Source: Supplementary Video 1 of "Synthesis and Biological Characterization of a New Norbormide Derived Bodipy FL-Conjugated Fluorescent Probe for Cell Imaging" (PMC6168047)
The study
Norbormide is a compound that constricts the peripheral arteries of rats. The authors attach the green fluorophore BODIPY FL to it, giving the probe MC009, and test its behaviour in living and fixed cells.

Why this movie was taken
It is part of the preliminary work on how to load the probe. Living LX2 cells (a cultured human hepatic stellate cell line, not sensitive to norbormide) are exposed to 100 nM MC009 in the medium and filmed by confocal microscopy at a single focal plane. There is one panel and one channel: green is MC009 fluorescence, with no other marker. One image every 30 s for about 25 min; the printed clock (read as min:s) runs from 03:00 in the first usable frame to 24:00 in the last. The paper does not say whether clock zero is the moment the probe was added. Scale bar 10 µm.

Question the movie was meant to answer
When the probe is in the medium, does fluorescence in the cells change over time, how fast, and where is it seen?

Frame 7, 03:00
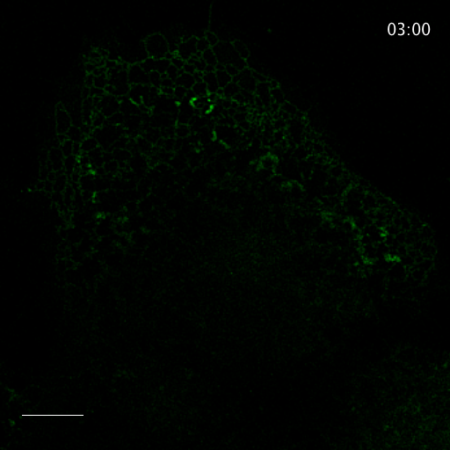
An LX2 cell, a human hepatic stellate line, takes up MC009 from its medium within the first minutes of the clock. The field is blank to 01:00 and shows only faint speckle at 01:30; internal membranes of the flat margin appear at 02:00 and are sharper and brighter by 02:30 to 03:00. This pace fits fly muscle, where MC009 reveals internal structures in under 2 min (PMC6453474), though the moment of addition is unknown and the blank start could be an imaging effect.

Stellate cells spread into flat sheets on glass, and in their thin margins the endoplasmic reticulum (ER) typically forms a single layer of tubules joined at three-way junctions, continuous with denser ER around the nucleus. MC009 outlines just such a mesh, with polygons about 1 to 4 µm across, so the ER is the likeliest site, although no second marker confirms it. Brighter short curved bodies and clumps within the mesh could be mitochondria, Golgi elements, or folded or stacked ER.

The cell edge carries no continuous bright line, so the probe is not mainly held at the plasma membrane. A small lipophilic conjugate probably crosses that membrane by diffusion and partitions into internal membranes, but binding to ER proteins would look similar. The dim central region probably includes the nucleus, though a plane near the glass may also miss the thicker cell body's membranes.

Neighbouring cells are only faintly labelled. LX2 cells are norbormide-insensitive, so labelling alone would not reveal the constrictor mechanism.

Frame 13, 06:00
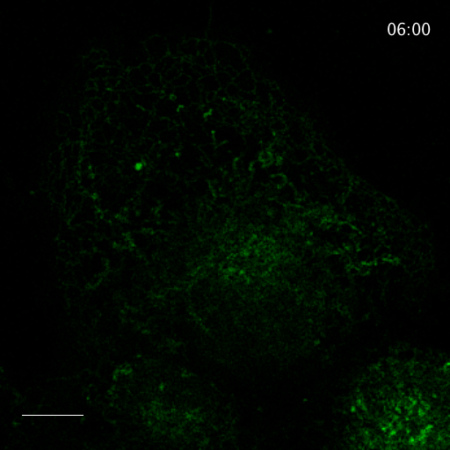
The probe now labels membranes deeper in the cell body as well as the flat margin. From about 04:00 a fine, dense meshwork emerges beside the presumed nuclear region, strengthening fastest between about 04:00 and 05:30 and then levelling off; its signal is roughly fivefold higher at 06:00 than at 03:00. The strongly labelled neighbour gains by about the same factor and the other also brightens. Packed perinuclear ER is the likeliest site, perhaps with Golgi.

Continued uptake probably contributes, but the marginal ER does not brighten in step. Along most of the margin the mesh is fainter at 06:00 than at 03:00, falling by about a third in the first 30 s, while along one flank it brightens until about 05:00 and then slips back. That uneven trend suggests the focal plane has moved up from the thin margin into thicker cell bodies, so the gain cannot be read as an uptake rate; probe redistribution is possible.

The marginal polygons change shape, as expected of living ER. Some clumps now appear as threads and rings, favouring mitochondria without proving it. A bright round body about 1 µm across could be a lipid droplet, which stellate cells can store; MC009 labels droplets in fly fat body but did not match a lysosome marker in fly muscle (PMC6453474), so a lysosome is less likely.

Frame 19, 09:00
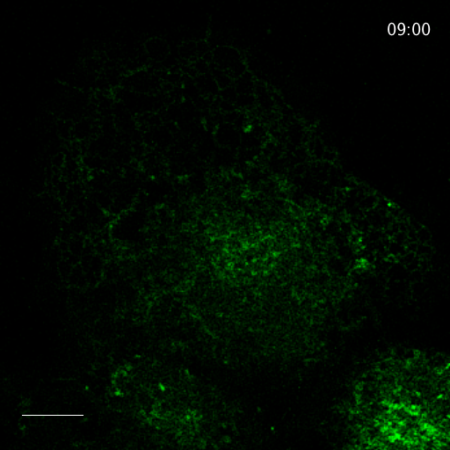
MC009 remains in internal membranes, and the fine meshwork now extends across much of the formerly dim central region of the main cell. No sharply bounded dark oval appears there, so the section probably skims ER just under or over the nucleus rather than cutting through it; probe inside the nucleus seems less likely, because the texture is reticular.

Signal steps up in all three cells between 06:00 and 06:30, by about 50 to 60% in the perinuclear mesh and both neighbours but less along the margin, too abruptly and too widely for steady uptake alone. The faint background in cell-free medium rises by roughly 40% in the same interval, so brighter illumination or more sensitive detection probably explains much of the step. The main cell then shows no sustained rise. Its marginal ER polygons fade by nearly a third from 06:30 and break up by 09:00, which fits continued focal drift into thicker cytoplasm, while the strongly labelled neighbour stays bright or gains slightly. Modest uptake is still possible.

Beside the perinuclear mesh, thread-like organelles loop, branch and gather into a compact clump within minutes, which fits motile mitochondria but also remodelling ER. The round body seen at 06:00 is gone from its place by 06:30, so it moved away or left the plane.

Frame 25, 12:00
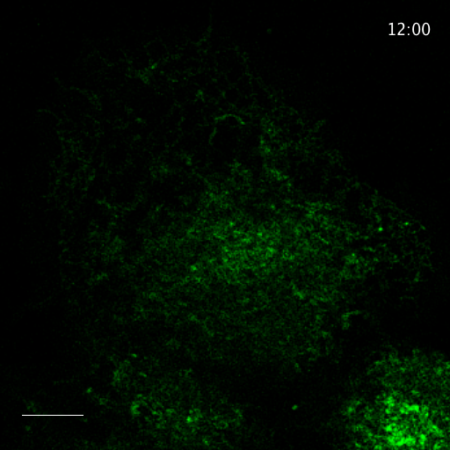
MC009 signal is close to steady in every cell in view: between 09:00 and 12:00 the main cell's perinuclear mesh and both neighbours each change by less than about 10%. Probe entry and loss may be nearing balance across these membranes, but photobleaching or drifting focus could hide slow uptake. The marginal ER holds about the same average signal over these minutes, yet its polygons look more broken at 12:00. Reshaping of the tubules, loss of sharp focus in the thin margin, or both would produce this, and loss of probe is not needed to explain it.

The labelled organelles remain mobile. A bright compact body beyond the perinuclear mesh lengthens and shifts between 09:00 and 10:30, then is no longer distinct by 11:00. The clump toward the side margin also loosens after 10:30. Both suit mitochondria moving or changing shape, though ER remodelling or movement out of plane is possible.

By 12:00 a curved thread about 5 µm long borders an unlabelled space. The space could be a vacuole, or simply cytoplasm with little membrane in this plane.

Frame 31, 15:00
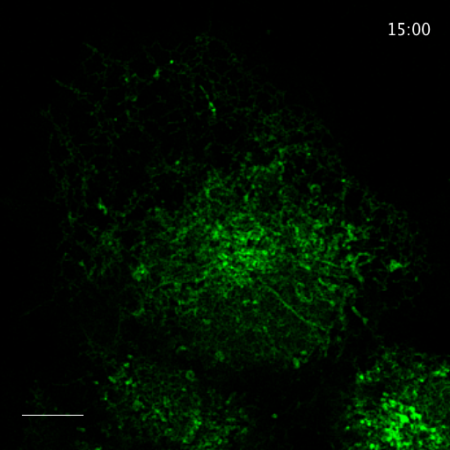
MC009's membranes come back into clear view, and the marginal ER is resolved again. The cells dim at 13:00, the weakly labelled margin almost vanishing while the bright cell bodies lose only about 15%. At that same frame the speckle in cell-free medium nearly disappears and stays low, and threads in the cell bodies look smoother and crisper. Recording conditions therefore probably changed at 13:00, so brightness on either side is not strictly comparable, and the dimming does not show loss of ER or probe.

From 13:30 the main cell's perinuclear membranes brighten by about half, and by 15:00 fine polygons again fill the margin. The strongly labelled neighbour barely exceeds its level before the dip, so refocusing on the main cell explains this better than a burst of uptake; some added accumulation there remains possible.

Curved threads and small rings now stand apart from the finer mesh around the cell centre, strengthening the case that mitochondria, as well as ER, carry probe. The brightest membranes cluster beside a rounded zone of faint, fine mesh, probably ER skimming the nucleus; the cluster could be Golgi or packed ER. From 14:00 a thread roughly 13 µm long crosses that zone and stays put: perhaps a nuclear-envelope fold, or a tubule or mitochondrion held along a microtubule.

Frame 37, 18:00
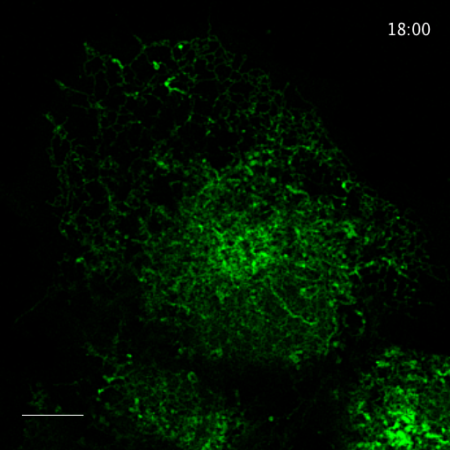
MC009 now labels one ER network continuously from the cell centre to the cell edge. The marginal mesh sharpens gradually, most clearly after 16:00, and by 18:00 closed polygons reach nearly to the border, with tubules branching into its corners. Unlike earlier, the margin gains while the perinuclear membranes keep their signal. Some further uptake may therefore contribute, but the strongly labelled neighbour does not rise clearly, so better focus near the glass remains the simpler explanation. Such a low plane would also place the fine mesh over the presumed nuclear zone beneath the nucleus rather than above it.

The long thread persists there, but its outer end bends into a hook by 17:30. That flexibility favours a mitochondrion or tubule over a nuclear-envelope fold. The bright cluster beside the nucleus stays in place while small unlabelled gaps within it change; Golgi or packed ER still fits. In the margin, bright bodies shift and change shape, and a branched one about 3 µm long stands out at 18:00, probably a mitochondrion among the ER tubules.

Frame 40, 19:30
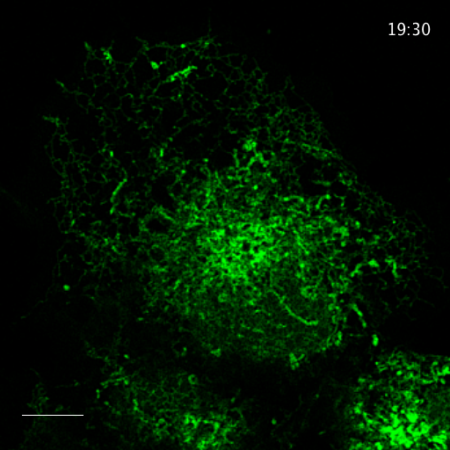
MC009 signal is rising across the whole main cell. The cluster beside the presumed nucleus brightens steadily by about a third from 18:00 to 19:30, the marginal ER mesh gains by nearly as much, and the neighbours rise by roughly a fifth and a third. Because thin margin and thick cell body gain together, and in all three cells, further uptake is now more plausible than focal drift from one to the other. A shared change in focus quality or illumination is still possible.

The thicker labelled bodies remodel faster than the surrounding mesh. The branched body in the margin stretches out at 18:30 and is a nearly straight rod about 5 µm long by 19:30. A similar rod becomes distinct in the side margin. Such changes suit mitochondria moving along microtubules, though small ER sheets could look alike. The long thread over the presumed nucleus holds its place, so it is probably tethered. Within the cluster, small round unlabelled gaps sharpen, one of them near the centre and almost stationary from 18:30; they could be vesicles or droplets that exclude the probe.

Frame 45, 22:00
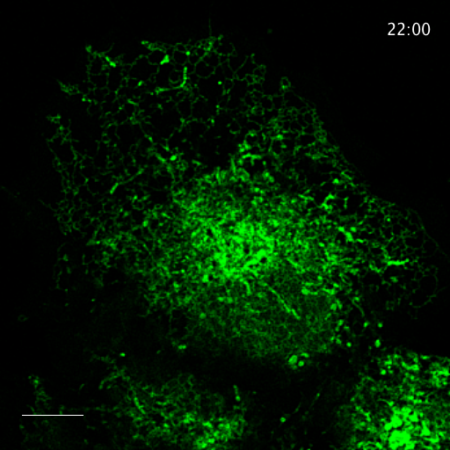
MC009 labelling strengthens further in both the perinuclear membranes and the marginal ER, each by about a fifth from 19:30 to 22:00, so focal drift from thin to thick cytoplasm alone explains it poorly. The gain isn't smooth, however: perinuclear signal peaks at 20:00, falls by about 10% in the single frame at 20:30, recovers by 21:00 to slightly above its 20:00 level, and then holds. Both neighbours dip in that frame too, so it was probably a brief focus or illumination change rather than probe leaving and re-entering. The neighbours end about a tenth brighter than at 19:30, as slow uptake would predict.

The long thread over the presumed nucleus is less fixed than I suggested. Its hooked outer end persists to 20:30 and is gone at 21:00, leaving a straighter thread of about 8 µm by 22:00. It may have retracted or tilted out of plane, while its inner part stays put.

In the margin, the straight rod folds into a hook by 20:30, curls, reopens by 21:30 and ends bent. Folding within 30 s while the ER polygons persist around it favours a flexible mitochondrion, though this remains unconfirmed.

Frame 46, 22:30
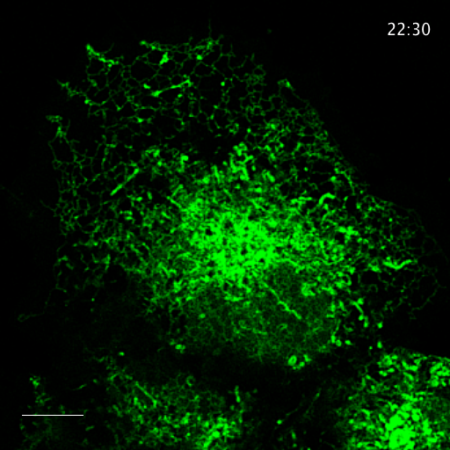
MC009 signal jumps in all three cells within 30 s. The main cell's perinuclear membranes and its marginal ER mesh each gain more than a quarter, individual threads and tubules become crisper, and the neighbours gain about a sixth and a quarter, the brighter one being partly saturated. The rounded zone over the presumed nucleus gains less than about 10%, which gives it a clearer border.

A uniform rise in illumination or detection would have lifted that zone too, and the background in cell-free medium does not change. A focal move from thin to thick cytoplasm would have dimmed the margin rather than strengthened it. Uptake into cytoplasmic membranes in every cell therefore probably contributes, but such a sudden step is unlikely to be steady uptake alone; a small, favourable refocusing may have coincided.

The bent rod in the margin straightens to about 6 to 7 µm, while a body in the side margin becomes longer and wavy. Both suit flexible mitochondria being pulled along microtubules, although part of the lengthening may come from focus. The thread over the nuclear zone stays in place at about 8 µm, consistent with tethering of this inner part.

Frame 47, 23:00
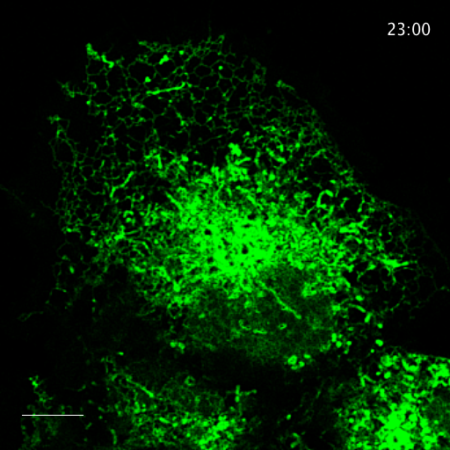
MC009 signal rises again in all the cells: by about a tenth around the main cell's centre and along its margin, and by roughly an eighth and a fifth in the two neighbours. The dense cluster beside the presumed nucleus spreads and merges into nearly continuous labelling. The fine mesh over the nuclear zone instead fades by up to about 10%, so the nucleus is better outlined. Rising signal in three cells and in the thin margin favours continued uptake into cytoplasmic membranes, while the dimming of the nuclear zone suggests the plane also moved slightly off the ER that covers the nucleus. The cluster's centre is now close to display saturation, which hides how much probe it gains.

Rounded unlabelled gaps up to about 1 µm across stand out within the cluster. They are probably vesicles or droplets that exclude MC009, although gaps between packed membranes could look similar.

Thick bodies keep reshaping: a curved one beside the cluster rises into a hook, and the wavy rod in the side margin shortens and kinks. Both still suit flexible mitochondria. The thread over the nuclear zone barely moves, consistent with tethering.

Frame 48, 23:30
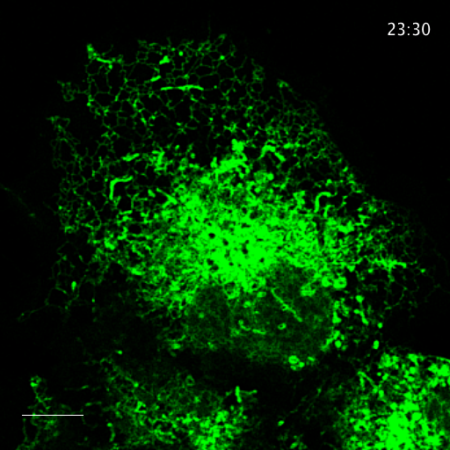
MC009 labelling spreads further through the membranes around the cell centre, and near-saturated signal now covers more of the perinuclear cluster. The average rise is only about 5 to 8% there and in both neighbours, and the marginal ER polygons show little consistent change. The shared rise fits continued slow uptake, but saturation hides its size in the brightest membranes and a small focal shift could add to it. Two of the larger unlabelled gaps stay almost in place while others become clear around them. That persistence favours discrete probe-excluding bodies, perhaps vesicles or droplets, over chance gaps between membranes.

The thick bodies move and bend faster than the ER around them. The marginal rod shifts lengthwise by roughly 2 to 3 µm in 30 s, a pace compatible with transport by microtubule motors, though transport is only inferred here. The side-margin rod bends sharply, and the hook beside the cluster opens.

The thread over the nuclear zone shortens to about 7 µm from its cluster-facing end. This weakens my claim that its inner part is tethered, though that end may only have left the plane.

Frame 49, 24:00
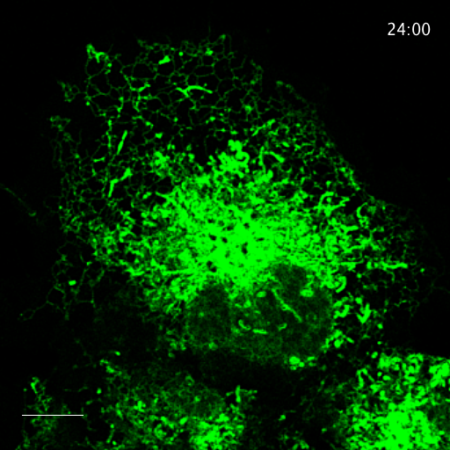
MC009 signal rises once more in the perinuclear membranes, where near-saturated labelling spreads toward the margin, while the presumed nuclear zone stays dim. Both neighbours gain about a tenth, at least as much as the main cell's centre, and the marginal ER keeps its polygons and is slightly brighter. Continued uptake in all the cells fits this better than a focal shift confined to one of them.

At least four unlabelled gaps in the cluster move less than about 0.5 µm, strengthening the case for discrete probe-excluding bodies; the central one has held nearly the same place since 18:30. The marginal rod shifts another 2 µm or so and now has a forked end, perhaps a mitochondrion branching or meeting an ER tubule. The hooked body beside the cluster partly unbends and thickens at one end. The thread over the nuclear zone stays near 7 µm, so its shortening has not continued.

Overall, MC009 was inside by 02:00 and ends brighter throughout the cytoplasm, most of all around the nucleus, mainly in ER-like membranes and probable mitochondria. Drifting focus, changed recording conditions and saturation prevent an uptake rate from being read.

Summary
MC009 probably crosses the plasma membrane by diffusion and collects in internal membranes of LX2 cells. The field is blank until 01:00; by 02:00 the probe already outlines a polygonal network in the thin margin, most likely ER. By 06:00 it also labels a fine perinuclear mesh and the neighbouring cells. After an abrupt step in all cells at 06:30, at least partly an imaging change, signal stays nearly level to 12:30. At 13:00 the recording itself probably changed: speckle in the medium vanishes and membranes look sharper. Brightness before and after cannot be compared exactly, and the plateau may hide slow uptake.

By 18:00 the ER network is continuous from centre to edge. From 18:00 to 24:00 the perinuclear membranes, the marginal ER and both neighbours all brighten, most steeply at 22:30, until the cell centre nearly saturates, while the nuclear region remains dim. Throughout, the ER polygons remodel. Thicker threads and rods, probably mitochondria, bend and travel up to about 2 to 3 µm in 30 s. The cell stays spread, with no visible contraction.

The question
The movie answers this partly. Fluorescence does change: membranes become visible between 01:30 and 02:00 and are much brighter by 24:00. The fairest comparison is within 15:00 to 24:00, after the recording change. Over that span the marginal ER gains more than fourfold, and the strongly labelled neighbour about doubles despite saturation. Focus contributes, especially in the margin, but the final rise from 22:00 to 24:00 occurs in thin margin, thick cytoplasm and both neighbours, with no rise in the medium. Real accumulation is therefore likely.

The signal lies in ER-like membranes, a perinuclear cluster and probable mitochondria, with little in the nucleus. In fly tissues MC009 likewise favours ER and mitochondria and spares the nucleus and plasma membrane (PMC6453474). The rate is not readable: focus drifts, brightness steps at 06:30 and 22:30, recording conditions change at 13:00, late saturation hides gain, and the time of addition is unknown. A related norbormide probe finished entering LX2 cells within a few minutes (PMC5034647); here signal still rises at 24:00. Organelle identities need separate markers.

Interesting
First, small unlabelled gaps persist within the perinuclear cluster. At least four barely move from 23:30 to 24:00, and one near the cluster's centre keeps nearly the same place from 18:30 to 24:00. I am fairly confident that it is a discrete structure, but not of its type. MC009 labels droplets in fly fat body and does not match a lysosome marker in fly muscle (PMC6453474), so lysosomes or other vesicles now seem likelier than lipid droplets; the central gap could also be the centrosome region, a guess. Far-red lysosome and droplet dyes and a centrosome marker would test this.

Second, by 24:00 the dim nuclear region looks like two rounded lobes separated by labelled membrane, with a thread about 7 µm long over one. This could be a lobed nucleus, two nuclei, or one nucleus indented by cytoplasm. Confidence is low from one plane; a DNA dye, a nuclear-envelope marker and a z-stack would decide.

Third, the marginal rod folds, straightens, travels and ends forked (19:30 to 24:00). The motion is clear; mitochondrial identity is probable, and branching is uncertain. A mitochondrial marker with an ER marker would identify it, and nocodazole would test dependence on microtubules.

